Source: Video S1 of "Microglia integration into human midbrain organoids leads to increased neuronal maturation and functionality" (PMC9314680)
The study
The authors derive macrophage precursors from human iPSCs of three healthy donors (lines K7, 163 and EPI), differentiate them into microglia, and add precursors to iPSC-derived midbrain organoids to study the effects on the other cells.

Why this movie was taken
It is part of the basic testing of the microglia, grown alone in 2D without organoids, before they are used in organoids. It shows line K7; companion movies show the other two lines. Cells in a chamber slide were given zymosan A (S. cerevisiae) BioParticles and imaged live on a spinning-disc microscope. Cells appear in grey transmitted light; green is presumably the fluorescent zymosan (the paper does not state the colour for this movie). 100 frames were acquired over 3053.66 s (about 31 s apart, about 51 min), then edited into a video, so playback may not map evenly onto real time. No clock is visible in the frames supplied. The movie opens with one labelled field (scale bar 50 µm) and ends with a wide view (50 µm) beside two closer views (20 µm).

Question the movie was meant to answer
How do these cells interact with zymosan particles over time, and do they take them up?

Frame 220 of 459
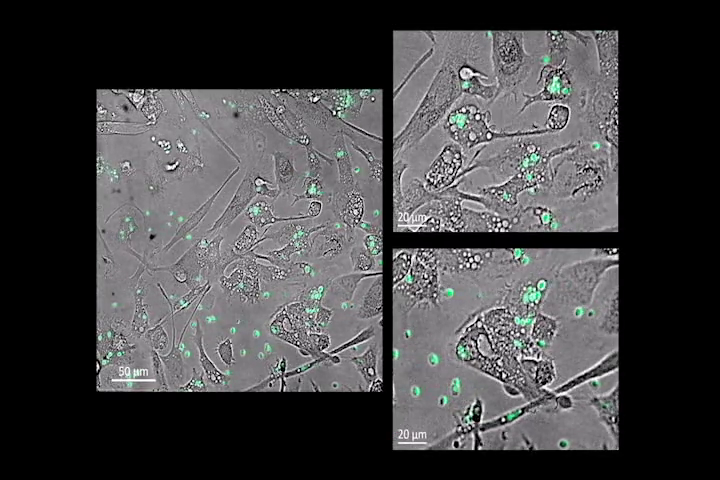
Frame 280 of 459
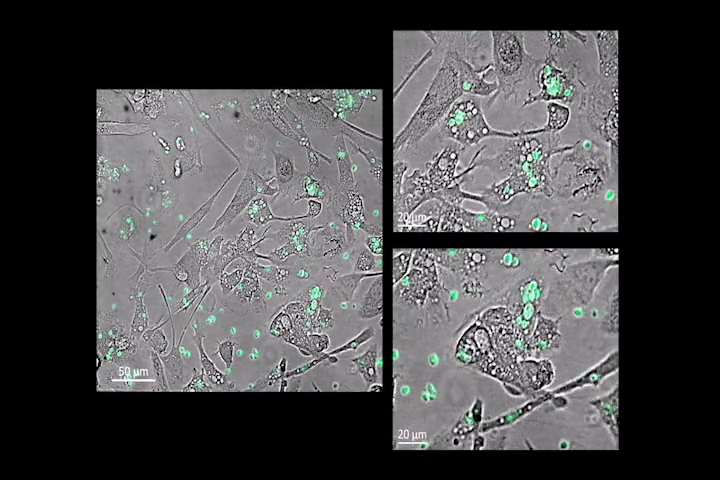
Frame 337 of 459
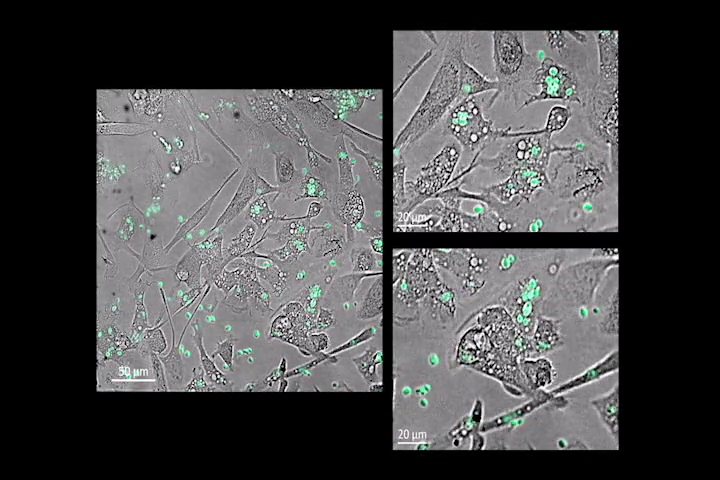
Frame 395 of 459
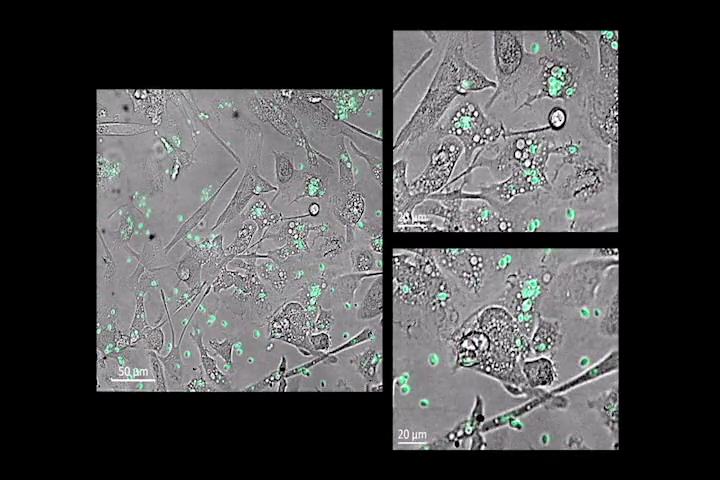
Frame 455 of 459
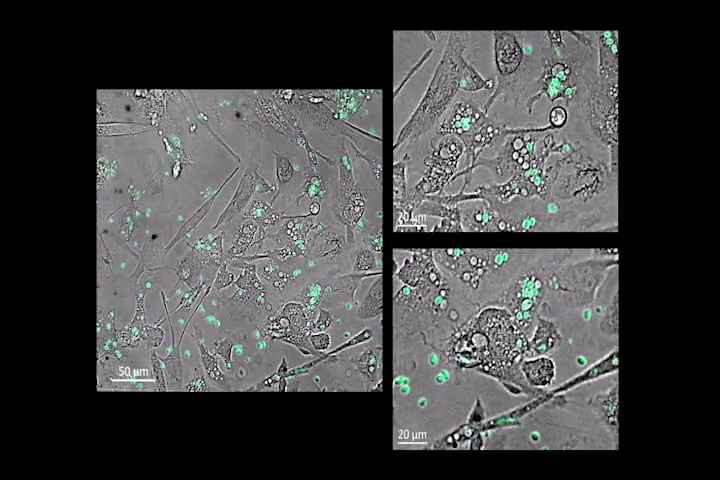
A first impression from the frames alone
A particle seems to be reeled in before the visible process touches it, over a longer distance than the notes report. The frames show this particle almost fixed through the first third of the film (frames 1-144). It then moves steadily towards the elongated cell. By eye against the scale bar, the total travel is roughly 20 µm, much more than the 5 µm in Note 9. Part of the approach (about frames 260-299) happens while a gap still separates it from the dark process tip, which does not clearly advance. Filopodia that bind a particle and pull it back are known in macrophages. I infer a tether too thin to resolve here, or transport by retrograde flow on a thin overlying or underlying lamella. Either would mean the capture range exceeds the visible cell edge, which qualifies the summary's 'local contact'.

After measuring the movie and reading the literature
Drifting particle meets a filopodium, then is held
A yeast particle that seems to be reeled in from a distance first wanders leftward as most loose particles in the dish do, and it becomes steady only after a visible thin cell projection meets it.

Limits first. This is one particle in one edited movie. The tests that would decide it (membrane or actin label, cell-free flow control, inhibitors) cannot be run here, and one control goes partly against my reading: in frames 243-290 the target moves -1.66 µm per displayed step, faster than every other loose particle in the close-ups and all but 1 of 6 in the wide panel.

The particle does end about 21 µm nearer the elongated cell, so the first reader's distance is right. But it was never anchored: its early net move is 4 µm over a 17 µm path. It behaves like a loosely settled particle. With the target removed, 18 of 21 loose tracks in this movie go left, averaging -0.72 µm per step (p = 4e-4). The direction survives five jitter cut-offs and holds in the opening field alone, 11 of 13. Bound particles stay put, so the stage did not drift. The 21 tracks can count a particle twice across segments. Support from the other lines is thin: 5 of 5 loose tracks in one S3 close-up go left, but 1 of 2 in its opening field, and S2 has too few.

Is the fast stretch special? Steps drawn from the other loose tracks give a run at least as large in 48-63% of simulated tracks, and 7 of 21 real tracks contain one. So the approach needs no tether, although the matched window leaves one possible.

Nor is the gap simply empty. A thin dark hair extends from the blunt shaft to about (580,141), and the particle arrives at it around frames 278-298. This is read by eye; the automated trace was too noisy. The particle then still bounces back about 4 µm, unlike cargo on a taut line.

Capture comes later. Mean step falls from 2.18 to 0.68 µm at frame 347 (p = 2e-4) as dark processes gather round the particle. It then moves 8.9 µm more. That is no faster than the drift, so active pulling is plausible but untested. 'Local contact' stands.

The paper reports uptake only in the passages, Figure 1 and videos S4 and S5 examined; Figure S1B was unavailable. Filopodial hooking of targets, and retraction with cargo in microglia, are already in print (opened). Nothing new is established. The practical lesson is to use loose particles, not stuck ones, as the drift control.

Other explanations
(1) A tether too thin to see pulls before visible contact: about 10%. For: run toward the process, faster than nearly all others in that window. Against: jittery, about 4 µm backward motion after apparent contact, no line seen across the gap, run size expected by chance.
(2) Transport on the flat wrinkled cell or an unseen lamella: about 6%. For: the particle lies by that cell. Against: its wrinkles look still and the motion is jittery until frame 347.
(3) Stage drift or editing: about 1%. Bound particles average near 0.
(4) Drift with no capture: about 3%. For: post-contact speed does not exceed drift. Against: jitter drops (p = 2e-4), though 4 of 5 other long loose tracks also show a drop at p < 0.05, some of them possibly by sticking to cells or glass.

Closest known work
Nearest opened: PMC3791455 (Moller 2013, passages read). Same: macrophage filopodium holds a target, then a local protrusion takes it up; it states that filopodia are reported to pull targets to the cell body. Differs: surface-bound E. coli, no inward movement seen.
PMC6427835 (opened, passages read): microglial filopodia and lamellipodia extend, engulf, then retract and internalise myelin debris. Same kind of event in microglia; differs in target and in tracking no single particle.
PMC1913848 (Kress 2007, phagocytic tentacles) and PMC3625890: tried, not in the open collection; known only as cited in PMC3791455.
Left as new: nothing established beyond one instance with zymosan in iPSC-derived microglia.

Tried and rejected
Stage drift (bound particles do not move). Early immobility (17 µm path). A wholly empty gap (hair seen by eye). The automated tip trace (noisy). My first count of 19 of 22 and 8 of 22 included the target's own early segment; replaced by 18 of 21 and 7 of 21. My first claim that the target's speed is ordinary holds over whole tracks but not in the matched window, and is now narrowed. My first claim that post-contact motion looks cell-driven from its travel is withdrawn as untested. My earlier phrase about particles on bare glass was not tested and is dropped. Cut at frames 335/338 was chosen after looking; replaced by a change-point permutation test.

